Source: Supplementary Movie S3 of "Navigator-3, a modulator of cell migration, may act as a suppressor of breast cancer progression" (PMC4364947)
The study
The authors use cultured human mammary cells, mouse models and patient samples to test what NAV3, a microtubule-binding protein whose gene is induced by the growth factor EGF, does in cell migration, microtubule behaviour and EGF receptor handling.

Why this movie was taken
It is part of the tests of EGF uptake and trafficking. Live MDA-MB-231 human breast cancer cells were pre-treated with control siRNA (left, labelled siCTRL) or siRNA against NAV3 (right, labelled siNAV3), then stimulated with EGF carrying the green dye Alexa Fluor 488 (20 ng/ml). The top row appears to be transmitted light, showing cell shape; the bottom row, in grey, appears to be the EGF fluorescence of the same fields, where bright signal marks labelled EGF. Imaging lasted about 25 min; the printed clock, read as min:s, runs from 00:00 to 23:40 in the usable frames. No scale bar is visible.

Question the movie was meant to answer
Where is the labelled EGF over time, and does its distribution or amount differ between control and NAV3-siRNA cells?

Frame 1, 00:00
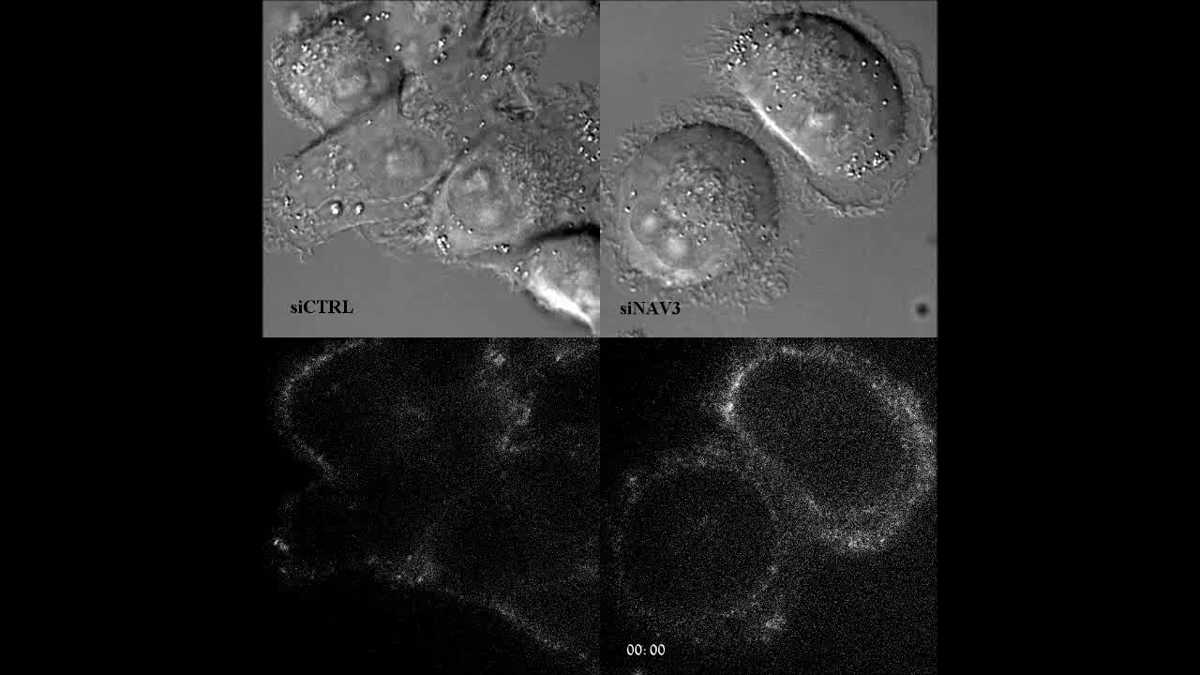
These MDA-MB-231 cells carry EGF receptors on their plasma membrane, and the labelled EGF marks where ligand is held, though it cannot tell which receptors are active. In other work on these and similar cells, EGF binding pairs and activates the receptors, which enter by endocytosis within minutes. Early endosomes then travel along microtubules, often toward the nucleus, and sort the cargo back to the surface or on to lysosomes for degradation. NAV3 binds microtubules, so the experiment asks whether losing it alters where EGF goes or how much accumulates.

At this moment the system is in the binding stage: EGF already sits at the cell margins while the interiors stay nearly empty, with few distinct internal spots. Control cells, crowded together, hold EGF mainly along free edges and at a few ruffled patches. The two NAV3-siRNA cells hold it in a broader band that matches the thin, ruffled lamella around each thick, nucleus-containing body.

The rim looks stronger in the siNAV3 cells, but the noise there is also higher, so gain, focal plane or the cells' isolation could explain it. Their rounder shape cannot be assigned to NAV3 loss from two cells. The informative test is whether EGF now moves inward as puncta.

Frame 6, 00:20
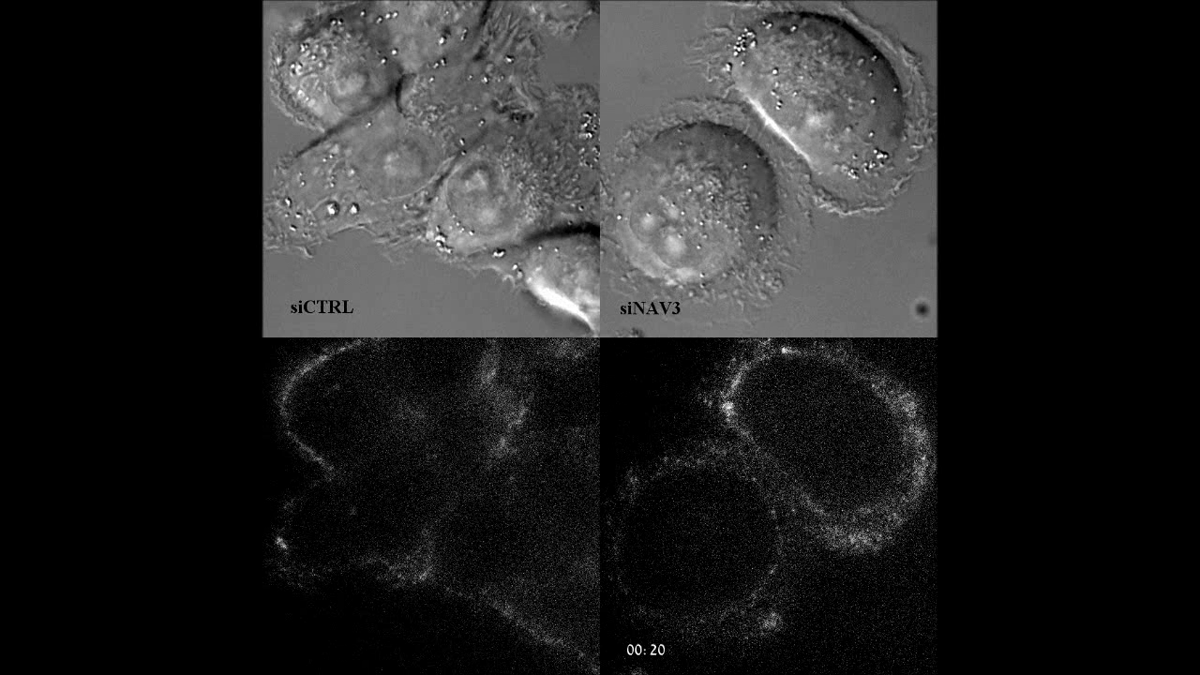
EGF is still held at the cell surface 20 seconds on, with no clear inward stream of puncta in either condition. Some binding and early coat assembly could be under way, but in other cells clathrin-coated pits typically take tens of seconds to pinch off, so empty interiors are expected and say nothing yet about NAV3.

The margins themselves are active. Ruffles in the control cells' lamellae change shape, and the EGF patches there become more diffuse, probably because ligand-bearing membrane folds shift in and out of focus. The siNAV3 rim becomes slightly grainier, with a compact spot at the far edge of the upper cell. This could be receptors clustering or membrane folding, but lower background noise would also sharpen it.

Refractile granules, perhaps lipid droplets or lysosomes, shift short distances in both conditions. The NAV3-siRNA cytoplasm is therefore not frozen, although these granules carry no obvious EGF and their movement does not test endosome transport.

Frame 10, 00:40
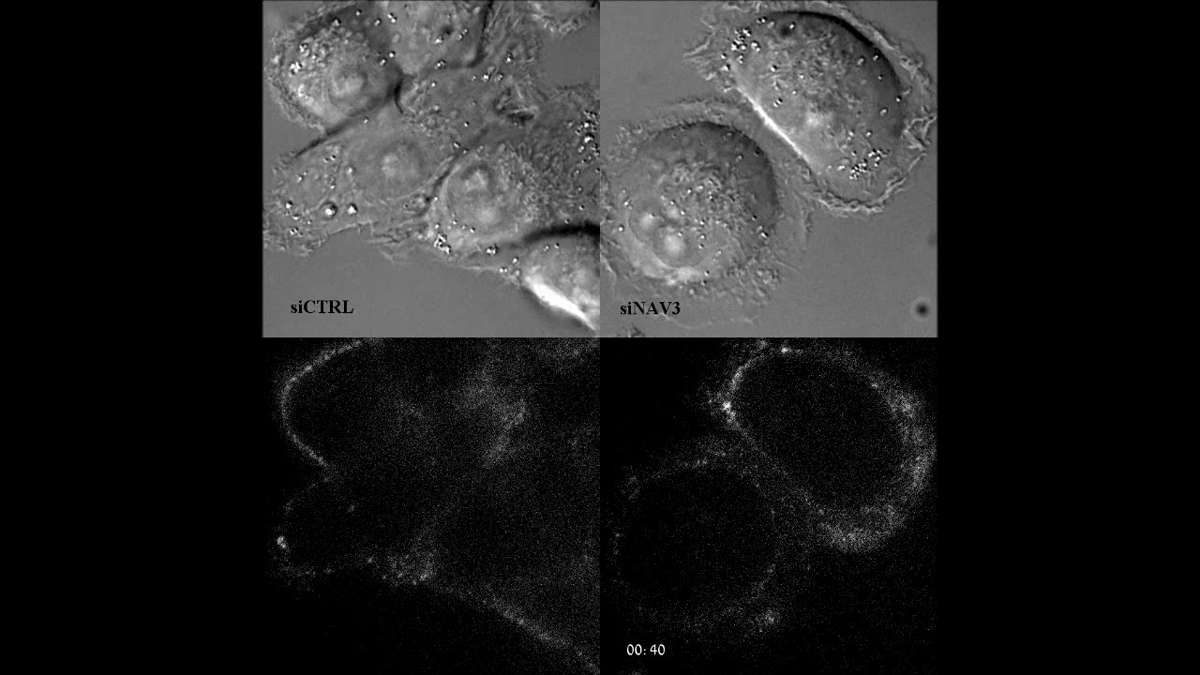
EGF remains mostly held at the surface, but a few concentrations of it now look stable. In the upper NAV3-siRNA cell, the spots at the corner nearest its neighbour and along its far edge stay in place throughout the interval. The control cells likewise keep a compact spot on a free edge and a faint one just inside the margin. Such persistence argues against noise and fits receptors clustered in pits or held in a stable membrane fold. The faint inner control spot could be an early endosome, but it does not travel and may lie on the upper or lower membrane.

Around the upper NAV3-siRNA cell, the outer lamella folds into more prominent ruffles. EGF receptor signalling drives actin ruffling through Rac in other cells, so this may be a response to ligand, although the margin was ruffled already. The interiors of both siNAV3 cells remain almost empty, and neither condition yet shows directed inward transport, so NAV3's role in trafficking is still untested.

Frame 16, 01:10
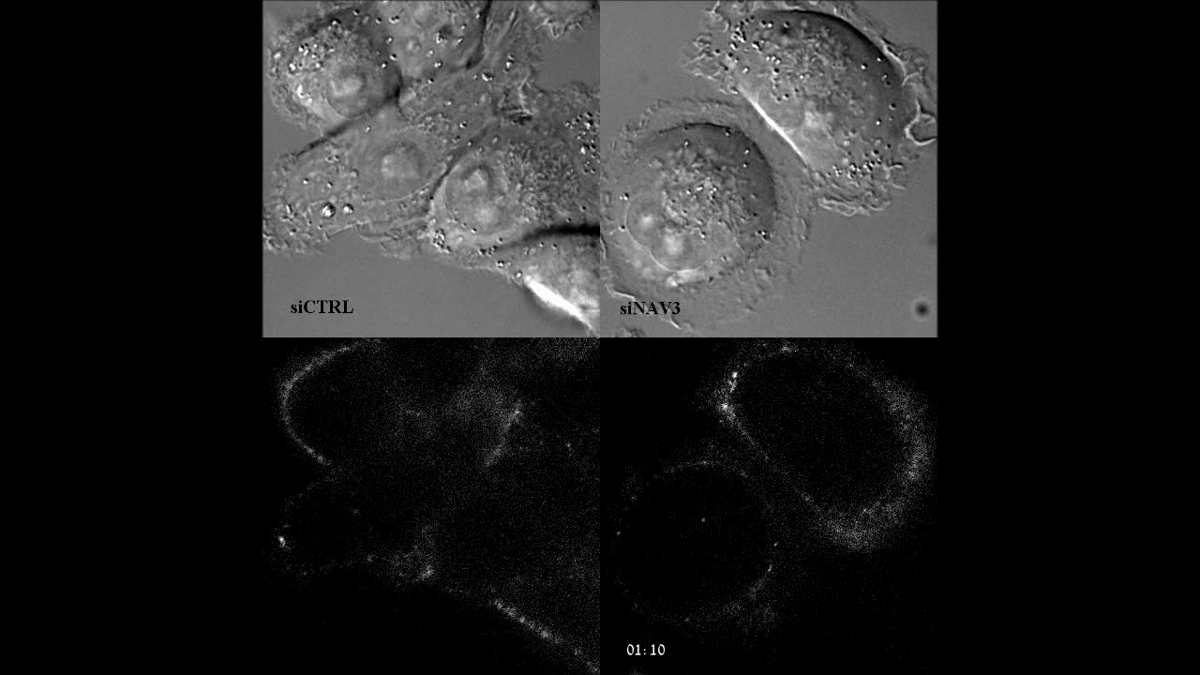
EGF is starting to gather from a diffuse surface layer into compact points, the likely prelude to endocytosis, though most ligand is still at the margins. The far rim of the upper NAV3-siRNA cell becomes beaded by 01:00, a pair of spots shows beside its corner spot at 01:10, and small spots line the edge of the lower cell's thick body. Control cells keep their bright edge spot, gain one near a cell junction on the free edge, and show a more beaded border. This fits receptors clustering in coated pits, which live for about a minute in cultured fibroblasts (PMC2731173), or just-formed endosomes; the movie cannot separate them.

At 01:10 the granules and lamellae of the siNAV3 cells change appearance abruptly while those of control cells do not, so focus probably jumped in that field alone. That could explain why the upper cell's broad rim dims and its far-edge spot, steady until 01:00, fades.

One isolated spot now lies inside the outline of the lower siNAV3 cell. It could be an early endosome, or a cluster on the upper or lower membrane brought into focus. Both conditions show clustering, so no NAV3 effect is evident yet.

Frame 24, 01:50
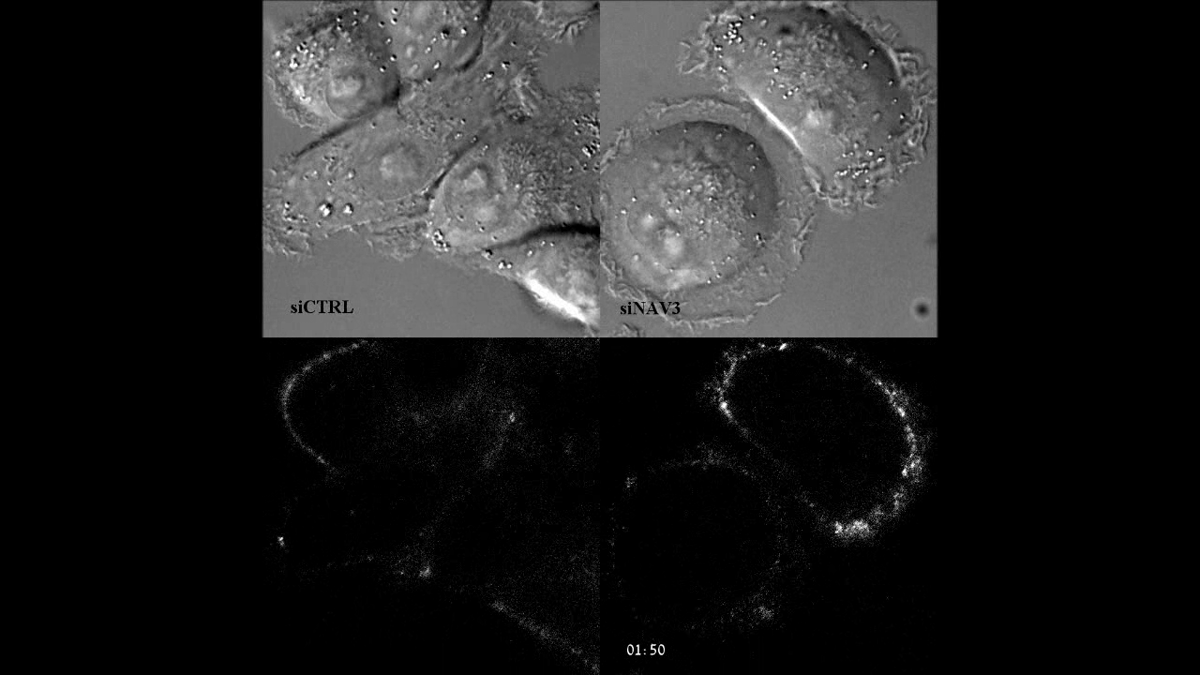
EGF in the upper NAV3-siRNA cell is now concentrating from a diffuse surface band into discrete points. Part of the sharpening is refocusing after 01:10, since the rim was already beaded at 01:00. From 01:20 to 01:50, however, with the cell's granules and outlines steady, several spots still strengthen and hold their places, densest at the end of the cell beyond its straight edge. Receptors gathering in coated pits or just-pinched endosomes would explain this, and ligand-bearing ruffles could add to it.

The lower siNAV3 cell keeps only a thin, faint EGF rim, which goes on fading even as its lamella margin becomes an almost continuous ridge of folds, probably actin ruffling after EGF. Its isolated inner spot vanished within ten seconds as focus returned, so my early-endosome suggestion is weak.

Control cells keep their edge spot and junctional patch, while their diffuse signal falls by about half. No focal jump accompanies that fall, and haze over the cell-free medium beside the siNAV3 cells has faded too, so slow detection or display changes may contribute and uptake cannot be read from it. The siNAV3 cells thus differ from each other as much as from control, and no inward transport is evident in either condition.

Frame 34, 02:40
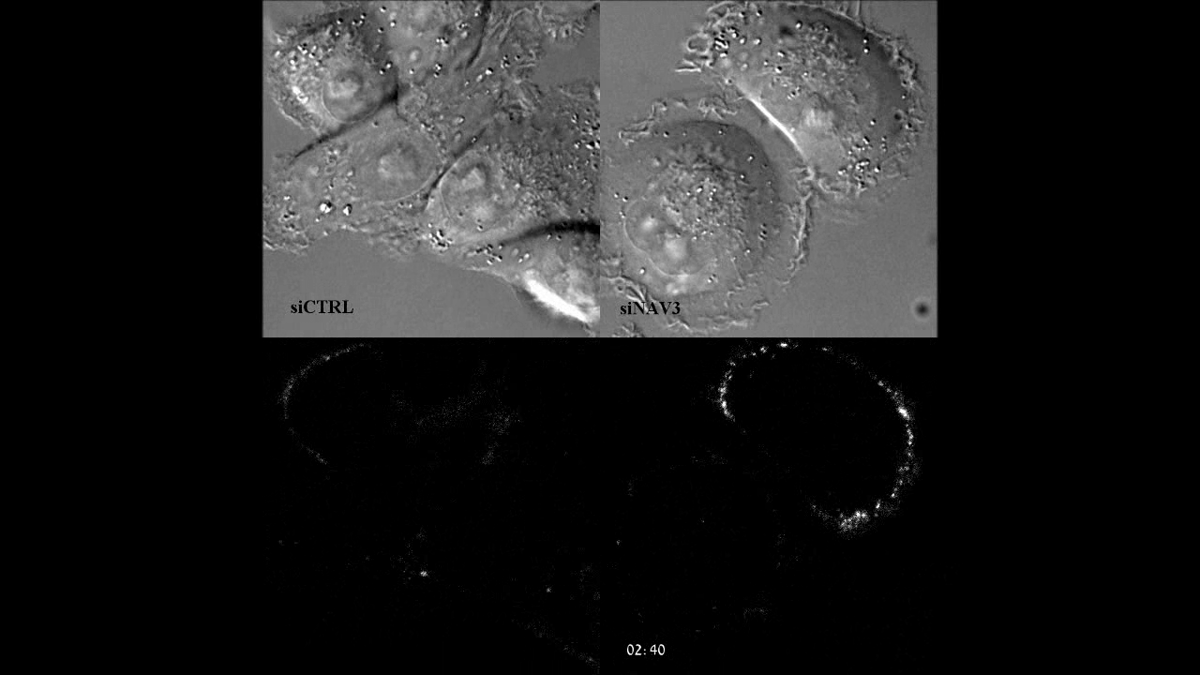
EGF on the upper NAV3-siRNA cell is clustering further: by 02:10, separate beads stand out along its rim and one far-edge cluster has strengthened, then holds its place. This beading begins before the next change in focus, so it supports receptors gathering in pits or newly formed endosomes. A faint spot just inside that edge keeps nearly the same position from 02:10 to 02:20, then disappears without a run inward.

Under the ruffled far rim of this cell, a round dark vacuole appears from about 02:00 and is well defined by 02:40. In EGF-treated A431 cells, closing ruffles form such fluid-filled macropinosomes (PMC9012786), so this is a good candidate, though it carries no clear EGF yet.

From 02:30, the nuclear outline and lamellar folds of the lower siNAV3 cell sharpen while its EGF dims, so focus probably moved there. Control EGF falls by about four-fifths between 01:50 and 02:40, but gradually and without a matching focal jump; uptake, bleaching, slow drift or display could all contribute. The control junctional spot persists, and at 02:40 a compact spot appears inside the lower-right control cell near its nucleus, perhaps a first endosome. Neither condition shows directed inward transport.

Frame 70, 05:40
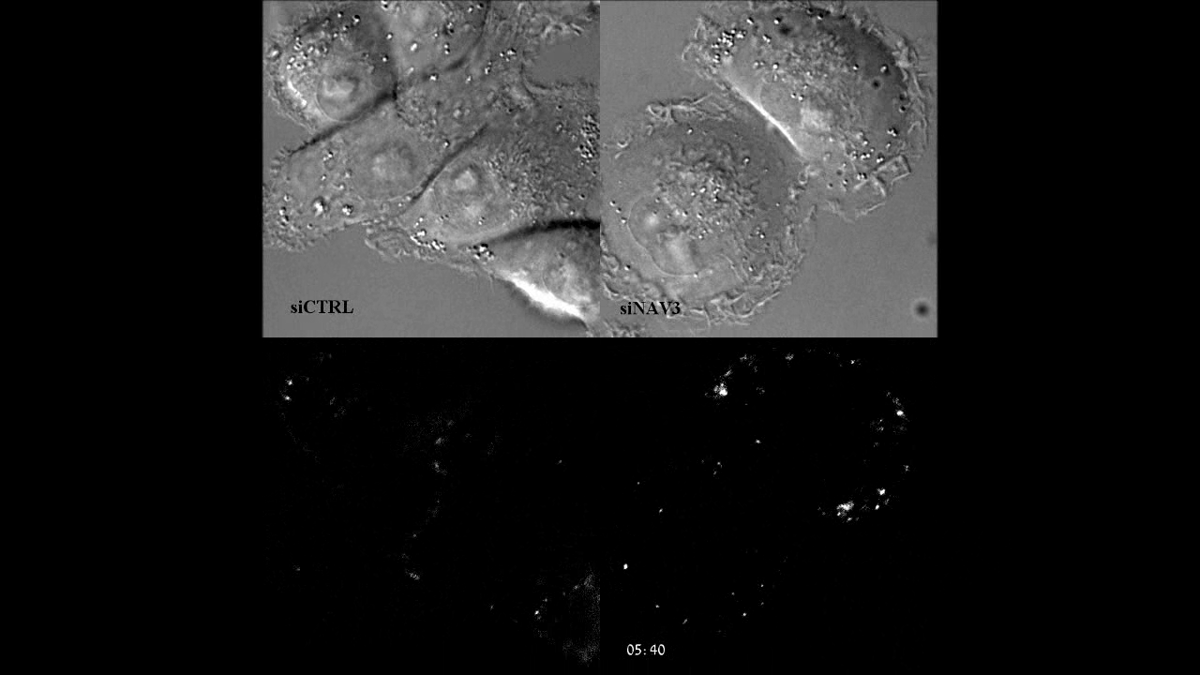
Both conditions now pass EGF from the surface into compact internal carriers, the best evidence so far for endocytosis, and they do so within the same minutes. In the lower-right control cell, the point near the nucleus persists to about 03:40, three are present by 04:10, and several ring the nucleus by 05:40. Other control cells collect spots along a shared border from 04:10 and near the upper-left nucleus from 05:00. The lower siNAV3 cell, whose interior was almost empty, gains points inside its ruffled margin from about 03:10, including one near the nuclear edge by 04:40. NAV3 siRNA therefore neither blocks nor obviously delays uptake here.

In the upper siNAV3 cell, dark vacuoles multiply beneath the ruffled far rim, small ones give way to a larger one at 03:40 to 03:50 as if fusing, and they drift inward as the ruffles thicken. EGF points touch the leading vacuole from about 04:20, while the beaded rim thins into fewer, brighter clumps. Macropinosomes sealed from ruffles would fit, though coated-pit endosomes docking on vacuoles could look the same.

Without continuous tracks, directed microtubule transport remains unproven. Control EGF is fainter, but it started fainter and focus may differ, so NAV3 cannot yet be credited.

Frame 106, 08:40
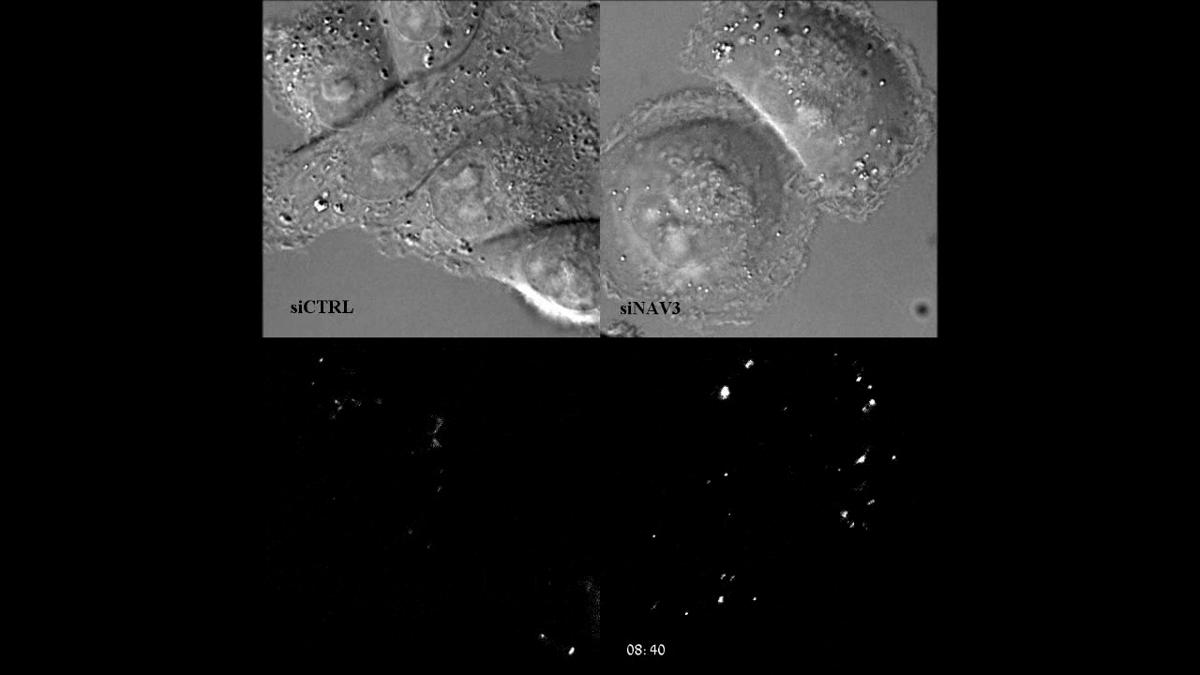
EGF-bearing carriers are now leaving the cell margin and moving inward in both conditions. In the upper NAV3-siRNA cell, spots along the far rim form an arc that keeps moving inward until about 08:30, over roughly an eighth of the cell's length, while the rim empties. From 06:10 one clump in this arc overlies a dark vacuole and shifts with it, and another near the end beyond the straight edge also overlies one. Some carriers are therefore probably macropinosomes or enlarged endosomes. Movement along microtubules could bring them in, but the slow, shared drift equally fits actin retrograde flow. The bright corner cluster compacts without moving inward.

The lower siNAV3 cell collects brighter spots until about 07:40, and one group edges toward the nucleus. Its coarse ruffles smooth into a broad, finely folded lamella, probably the EGF-induced ruffling subsiding.

In the upper-left control cell, EGF fades from the free edge while faint spots gather near the nucleus. In the middle control cell, the border chain thins and gathers into a patch in the granular cytoplasm beside the nucleus by 08:40. Inward collection with NAV3 siRNA thus has a control counterpart. Late focal drift may account for spots lost by 08:40.

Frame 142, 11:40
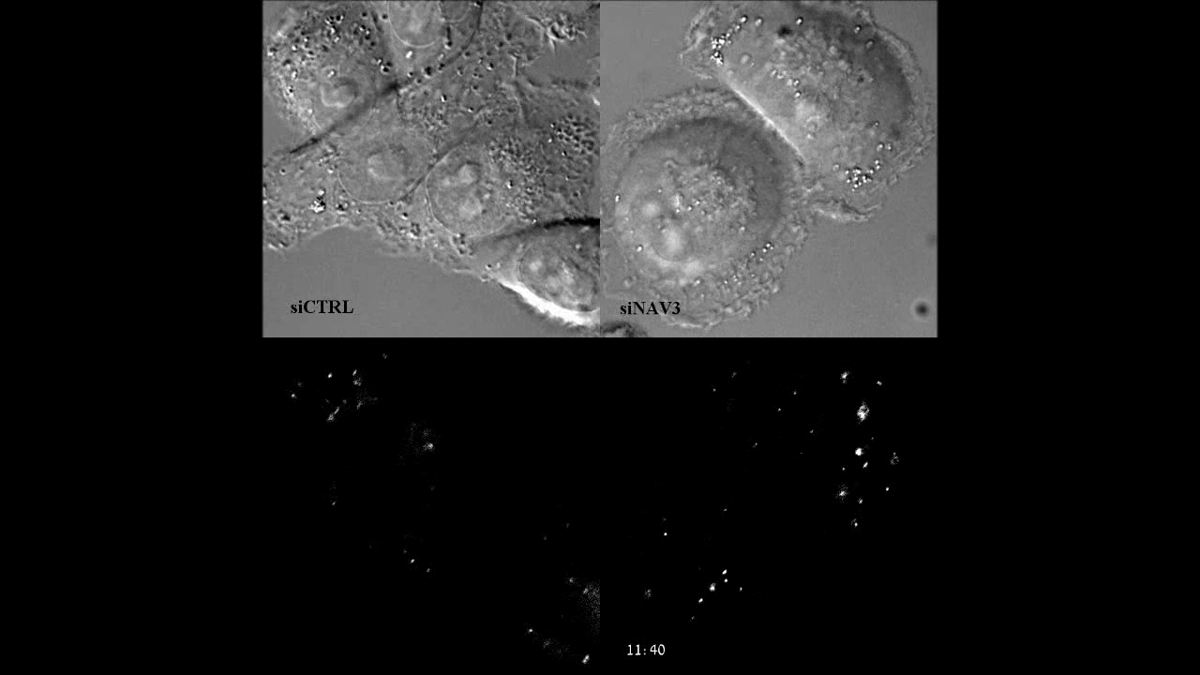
EGF is now held mostly in separate internal carriers in both conditions. In the upper-left control cell, perinuclear spots become more numerous and brighter, strengthening the case that it internalises ligand. In the middle control cell, the patch beside the nucleus compacts around a brighter body. Carriers still look dimmer there than with siNAV3.

In the lower NAV3-siRNA cell, several carriers creep toward the cell centre from different sides, as slow microtubule-based transport would predict. Actin flow is less likely this deep but not excluded. In the upper cell, the far-side arc almost stops advancing and coarsens into fewer clumps. One of them forms a ring around a dark vacuole by 11:40, as expected if EGF lies on the membrane of a macropinosome or large endosome, or in small endosomes crowded on it.

That cell's long-lived corner cluster splits by 11:10 and is nearly gone by 11:40, while scattered faint spots lie inside. It may have dispersed inward, recycled or left focus. Detail in the siNAV3 cells has been softening slowly without a sudden jump, so gradual focal drift is plausible. Inward movement with reduced NAV3 argues against an absolute need for it.

